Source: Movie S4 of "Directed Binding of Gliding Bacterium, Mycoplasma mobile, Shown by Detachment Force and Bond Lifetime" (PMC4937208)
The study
M. mobile glides on surfaces carrying sialylated oligosaccharides, using many flexible legs. The authors stop cells by starvation, attach an avidin-coated bead to one end of a biotin-labelled cell, and pull with optical tweezers forward or backward relative to the gliding direction to test how the cell's binding to the glass responds.

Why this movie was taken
It is an example of a backward bond lifetime measurement. The cells used for these measurements were the gli521(S859R) mutant, whose binding and gliding are half those of wild type. The large dark ring with a white centre is the 1.5 µm polystyrene bead held in the trap; it can serve as a scale, as there is no scale bar. The glass coating is not stated for this movie (probably horse serum). There is no fluorescent marker. The same measurement is shown twice, at ×1 and then ×1/10 replay speed, with a printed clock (apparently min:s:hundredths). The stage is displaced at 2.0 mm/s at clock 00:01:09.

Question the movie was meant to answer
How do the trapped bead and the attached cell behave before, during and after a rapid stage displacement, and with what timing?

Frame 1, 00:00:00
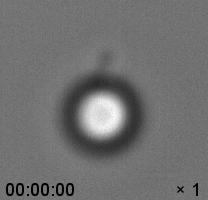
*Mycoplasma mobile* is a small, wall-less, flask-shaped bacterium that glides with its tapered end leading. From other work, hundreds of flexible legs of the protein Gli349 around the cell neck catch sialylated oligosaccharides on the glass, pull and let go. ATP hydrolysis inside the cell drives them, and Gli521 is thought to pass on the force like a crank. The S859R change in Gli521 halves binding and gliding, so probably fewer or weaker legs hold this cell.

Starvation has removed the energy for stepping, so the experiment treats the legs as passive bonds. The bead, fixed to the cell surface by avidin and biotin, is held by the trap. When the stage moves, the glass will carry the bound cell away from the trap and load the legs backward; how long they hold is the bond lifetime.

For now the cell sits beside the bead as a faint, short projection, with about 0.4 µm showing and the rest probably hidden by the bead's image. The stage has not yet moved, so the legs should carry little load. One still frame cannot prove attachment to the glass, nor show which pole leads; the backward direction comes from the experimental design.

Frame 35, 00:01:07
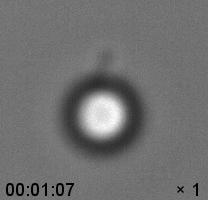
The starved cell stays put for the whole second before the pull: the bead holds its position in the trap and the cell keeps the same length and direction beside it. Energized wild-type *M. mobile* glides at a few micrometres per second, so even this half-speed mutant would probably have moved a micrometre or more, or tugged the bead off centre. The stillness fits legs that have stopped stepping, although a stiff trap could also hold back a weak pull.

The steady direction fits a cell bound to the glass but is weak evidence for it. A free 1.5 µm bead in open water would typically turn by tens of degrees in a second. Yet in the study's companion movie of a slower backward pull, a cell keeps its direction on the bead for more than a second after it comes off the glass, so the trap, the nearby glass or quick rebinding can also prevent turning. Leg bonds probably hold the cell here, under little load, but only the pull can show it. This is the baseline, about 0.03 s before the stage moves.

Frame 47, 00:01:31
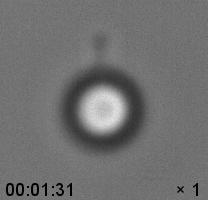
The legs hold the starved cell on the glass against a sudden backward load, then let it slip. By clock 00:01:12 the moving glass has carried the cell about 0.5 µm and dragged the bead about 0.3 µm from its pre-pull position, confirming the suspected attachment. The cell swings into line with the pull, and its far end now lies about 0.2 µm farther from the bead, with a thin stretch between. Slack in the bead link and stretching of the wall-less cell probably explain this. The bead's changed focus suggests it is also drawn up or down.

Through 00:01:27 the bead creeps back by about 0.07 µm, then covers most of the remaining distance by 00:01:31. Cell and bead return together at constant spacing, so the yielding contact is between legs and glass. The cell also shifts sideways by about 0.05 µm during the fast slip, as if it now hangs from a different group of legs. Successive leg bonds probably break and shift load to the rest. The bead is still about 0.1 µm short of its pre-pull position; a freed bead should recover within milliseconds, so some bonds probably remain, unless video blending mimics this halfway position.

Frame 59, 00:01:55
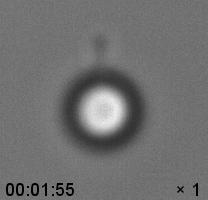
The remaining leg bonds now hold the starved cell in a partly released state. For about 0.35 s after the slip, the cell and bead barely move and the bead stays roughly 0.1 µm short of its pre-pull position. This steady pause makes video blending an unlikely explanation for the halfway position and supports surviving attachment. The trap pulls roughly in proportion to displacement, so the legs now bear about a third of the load seen just after the pull. With less force, each bond probably breaks more slowly and freed legs may rebind, although bead sticking to the glass could also cause the pause.

By 00:01:55 the bead's image brightens at its centre, the bead edges about 0.015 µm toward the trap centre and the cell about 0.025 µm. Both shifts are several times larger than the scatter during the pause, so another bond or two has probably yielded, relieving some tilt or vertical pull. The thin stretch between them persists, so the cell remains in line with the load.

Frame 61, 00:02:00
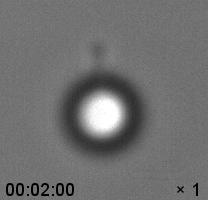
More load-bearing leg bonds let go, and the trap draws the starved cell and bead back together. Within about 0.08 s the bead moves about 0.06 µm, to within about 0.02 µm of its pre-pull position, and its centre brightens strongly, beyond its brightness before the pull, as the vertical pull or tilt is probably relieved. The cell follows by about 0.1 µm and stays attached to the bead, so the yielding contact is again between legs and glass. Its far end is about 0.05 µm closer to the bead, as expected if the link or wall-less cell body relaxes with falling tension.

The release is probably still partial. The cell's far end remains about 0.12 µm farther from the bead than before the pull, the thin stretch persists, and the cell has not swung, all of which fit a few legs still holding the cell under low tension. A link that was permanently lengthened could look the same. If load does end here, the attachment lasted about 0.85 s from the stage movement; the small shift at 00:01:55 was probably the start of this yielding.

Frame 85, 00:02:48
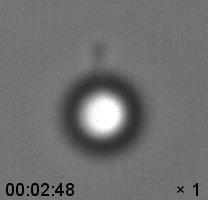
A few leg bonds probably still hold the starved cell at low load, and nothing visibly yields for about 0.8 s. After the first hundredth of a micrometre of recoil the bead stays fixed to within about 0.002 µm, about 0.01 µm from its pre-pull position, with the same focus. The cell keeps its length, direction and thin connecting stretch.

That stretch argues against full release. The cell's far end remains about 0.12 µm farther from the bead than before the pull; an elastic link or wall-less cell should have shortened by now if nothing held the far end. So some tension probably persists between the legs and the trap, and this plateau is longer than the earlier pause, as expected if bonds last longer under a smaller force. Unloaded legs may also have rebound, since binding itself probably needs no energy from stepping.

The cell's steady direction fits a held cell too, but the trap or bead-glass contact could also prevent turning, and a link lengthened for good would keep the stretch without load.

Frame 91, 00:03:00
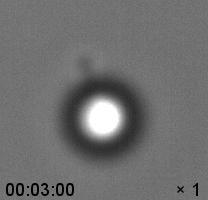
The last load-bearing leg bonds holding the starved cell probably fail now, and the trap recovers both bead and cell. Up to 00:02:55 the cell keeps its direction while the bead creeps about 0.03 µm away from the held end. By 00:03:00 the cell has swung about 15° around the bead, its far end has moved in by about 0.1 µm, and the thin stretch has all but vanished. The bead ends about 0.055 µm further along than on the long plateau, with a tighter bright centre that suggests a small change of height or tilt.

A tether losing its anchor would relax and swing like this, whereas a broken bead link would leave the cell behind on the glass. The cell's length beside the bead returns to its value before the pull, so the long plateau was held under some tension and the stretch was reversible. In the companion movie of a slower backward pull, detachment looks similar: the bead snaps back and brightens, and the cell shortens while staying on the bead.

The attachment therefore lasted about 1.8 s from the stage movement, if this is release. One slack bond could still remain.

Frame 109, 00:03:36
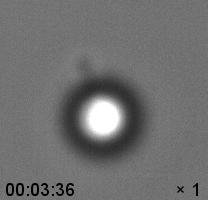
The starved cell and bead stay at low load, with no further yielding for about 0.6 s. The bead holds the position and focus it reached at 00:03:00 to within about 0.002 µm, and the cell keeps its new direction to within about a degree. The bead's steadiness fits a trap with little load left to relieve, and the cell's continued contact shows that the avidin-biotin link outlasted the leg bonds that failed.

The cell does not swing, however. A freely turning 1.5 µm bead would typically rotate by roughly 40° in this time in open water, somewhat less near glass. So something limits rotation: the trap aligning the uneven bead-cell pair, the bead touching the glass, a slack surviving leg, or legs that rebound to sialylated oligosaccharides once unloaded.

Stillness is not good evidence for a surviving leg. In the companion slow-pull movie a cell also keeps its direction on the bead for more than a second after its stated detachment, although the bead there is soon drawn along again, which suggests legs can rebind. The 1.8 s therefore marks the last visible yielding, and probably the release, but complete detachment is not proven.

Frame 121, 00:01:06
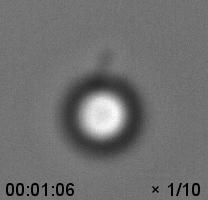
The slow replay returns to the starved cell about 0.05 s before the stage moves, with its legs holding the glass as in the first pass; nothing has rebound or swung back. Seen against the end state, this baseline shows what the pull changed. The cell points about 20-25° away from its final direction around the bead, while its visible length is nearly the same. Its anchorage therefore set its original direction, and yielding bonds let it settle differently without losing the bead.

The bead now sits about 0.04 µm nearer the held cell than at the end, and its centre is less bright, so its height or tilt probably differs too. The legs may have held it slightly away from the trap's preferred position, perhaps by pressing the cell close to the glass. The pre-pull position is thus a tethered baseline, not necessarily the trap centre, and the legs may already have borne a small load before the pull.

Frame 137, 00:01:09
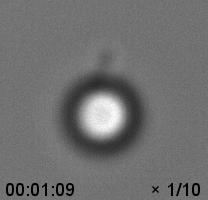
The starved cell's leg bonds still hold it at the tethered baseline, and the pull has not yet visibly reached them. Over about 0.05 s the bead keeps its place and focus, and the cell keeps its length and direction within jitter of a few hundredths of a micrometre. Any small load the legs already carry is therefore borne without visible creep. This short stillness adds little evidence for anchorage, since even a free bead would typically turn only about 10° in this time.

The clock now reads the stated moment of stage movement, so it gives the starting point for the bond lifetime. At 2.0 mm/s the glass needs only about 0.25 ms to move the roughly 0.5 µm the cell was carried in the first pass. The legs will thus be loaded far faster than one camera frame, almost as a step, and the later slow yielding should reflect bond failure under load rather than gradual loading.

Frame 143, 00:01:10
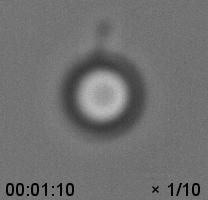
The leg bonds take the backward load almost as a step: the glass carries the starved cell about 0.6 µm, and the cell drags the bead about 0.4 µm out of the trap. Their separation grows by 0.15-0.2 µm within the same brief jump, and a thin neck appears. This speed fits slack or elastic stretch in the link and wall-less body better than slow flow. The bead's dimmed centre suggests that the pull also tilts it or changes its height.

Cell and bead then recoil together by about 0.05 µm toward the trap while their spacing holds. The weakest leg bonds have probably broken early, leaving others to carry the load, although legs stretching or the stage settling after an overshoot could give the same recoil. The cell keeps most of its displacement, so the attachment survives.

The first pass missed this peak, because its first frame after the jump already showed the bead only 0.3 µm out. Measured from where the bead finally settled, the pause after 00:01:31 carried about a third of the true peak load.

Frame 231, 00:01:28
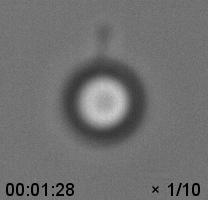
The starved cell's leg bonds still hold most of the backward load but give way in stages. During the first 0.05 s, to 00:01:13, the bead recoils about 0.05 µm toward the trap and the cell about 0.04 µm, so the two move almost as one and the legs at the glass do most of the yielding. The cell also swings the last few degrees into line with the pull.

From 00:01:13 to about 00:01:25, the bead creeps only about 0.025 µm in 0.2 s and the cell about 0.01 µm. The gap between them lengthens by the small difference, so in this stretch the link or soft, wall-less body probably creeps at least as much as the legs, at a nearly steady load. The slow lengthening, 0.02-0.03 µm over the whole interval, is minor beside the rapid stretch at the pull.

Between 00:01:25 and 00:01:28 cell and bead slip together by roughly another 0.03 µm in 0.05 s, several times faster. This points back to the leg-glass contact, where a few bonds probably break and pass load to their neighbours, leading into the larger slip seen in the first pass.

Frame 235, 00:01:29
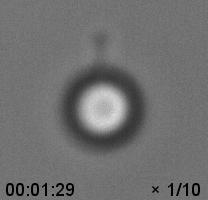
The leg bonds now give way much faster, and this is the large slip seen in the first pass. In about 0.015 s, the starved cell and bead move together roughly 0.11-0.12 µm toward the trap. The slip ends an acceleration: the bead crept at about 0.13 µm/s up to 00:01:25, at about 0.7 µm/s up to 00:01:28, and now moves at about 8 µm/s. Its spacing from the cell stays nearly constant and the thin neck persists, so the legs are yielding at the glass rather than the bead link or cell body.

The trap's pull weakens as the bead returns, yet the slip speeds up. Load-bearing bonds are therefore probably lost faster than the force falls, so each survivor carries more and fails sooner, like a cascade. A fully released bead should recoil within about a millisecond and all the way; this slip is slower and stops partway, so some bonds probably still hold or briefly rebind. The bead's slightly brighter centre fits partial relief of tilt or vertical pull. The cell also shifts sideways by about 0.05 µm, well beyond jitter, as if the load has passed to legs at another point on the glass.

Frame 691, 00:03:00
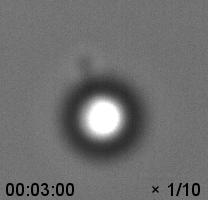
The leg bonds that survived the large slip let the starved cell go in stages. Bead and cell first pause for about 0.35 s. After a slight creep they slip again at 00:01:56-00:01:57: the bead moves about 0.05 µm in 0.02 s, its centre brightens strongly, and the cell starts to shorten. A steadier plateau then lasts about 0.7 s, with the cell still stretched by about 0.12 µm, so a few legs probably keep some tension.

From 00:02:49 the bead yields another 0.04 µm in small advances over 0.1 s. At 00:02:56 it snaps to its final position, and within 0.03 s the cell shortens to its pre-pull length. Only then, by 00:02:58, does the cell swing about 15°, still on the bead. The failed contact is therefore legs on glass, not the avidin-biotin link, and the attachment lasted about 1.8 s.

Accelerating creep comes before both the first slip and the release, as expected when fewer and fewer legs share the load. The plateaus lengthen as the trap force falls, so survivors probably last longer under smaller force. The stretch fully recovers, so it was elastic or slack in the link. A slack leg could still remain.

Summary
*Mycoplasma mobile* glides with flexible legs that, from other work, catch sialylated oligosaccharides, pull and release, and need ATP to let go (PMC6935860). Here starvation leaves the legs as largely passive bonds, and the trap loads them through a bead on the cell. Until clock 00:01:09 the gli521(S859R) cell stays still, probably held by its legs. By 00:01:10 the moved glass has carried the cell about 0.6 µm and dragged the bead about 0.4 µm; the cell aligns with the pull and a thin neck appears. The legs hold, creep, then slip quickly at 00:01:28-00:01:29. They pause for about 0.35 s roughly 0.1 µm short of the pre-pull position and slip again at 00:01:56-00:01:57. A plateau of about 0.7-0.8 s follows with the cell still stretched by about 0.12 µm, so some load remains. From 00:02:49 they creep again; at 00:02:56 the bead snaps to its final position, the cell shortens to its original length, and by 00:02:58 it has swung about 15°. The last load-bearing bonds have probably failed. Nothing more yields by 00:03:36. The cell stays on the bead throughout, so legs, rather than the avidin-biotin link, gave way.

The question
The movie answers this largely. Timing of bead and cell is clear: still before 00:01:09, displaced together by 00:01:10, then returned in stages at 00:01:28-00:01:29, 00:01:56-00:01:57 and 00:02:49-00:02:58. The clock's last field counts sixtieths, since it passes from :55 to :00, so the backward bond lifetime is about 1.8 s if the final snap marks release. The snap, brightening and shortening resemble the stated detachment in the companion slow-pull movie, where the cell also stays on the bead. Complete detachment is not proven: the cell never turns freely, although it does not in the companion movie either. Leg breakage is inferred, force is uncalibrated, and one cell cannot give a lifetime distribution or a forward-backward comparison. A later paper states that the foot detaches forward with 1.8 times less force than backward (PMC6935860).

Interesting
1. The attachment fails by accelerating creep, slips and pauses. Several legs probably share the load, and survivors last longer as the trap force falls. I am sure of the staged return, less sure that steps are leg bonds. High-speed bead tracking at constant force, with free sialyllactose to reduce leg number, could test this.

2. The cell-bead spacing grows by about 0.2 µm under load, shortens with each large drop in load after the first slip, and returns to its starting value on release. The wall-less body or its link to the bead may be elastic, buffering the legs; bead rolling could mimic this. Confidence is moderate. Fluorescent membrane and internal markers, or a second bead on the same cell, could locate the stretch.

3. After release the cell holds its new direction for at least 0.6 s. The trap may align the bead-cell pair, the bead may touch the glass, or unloaded legs may rebind without stepping energy; in the companion movie the bead is drawn along again soon after detachment, which suggests rebinding is possible. Confidence is low. Lifting the bead off the glass, or repeating with free sialyllactose, would separate these.

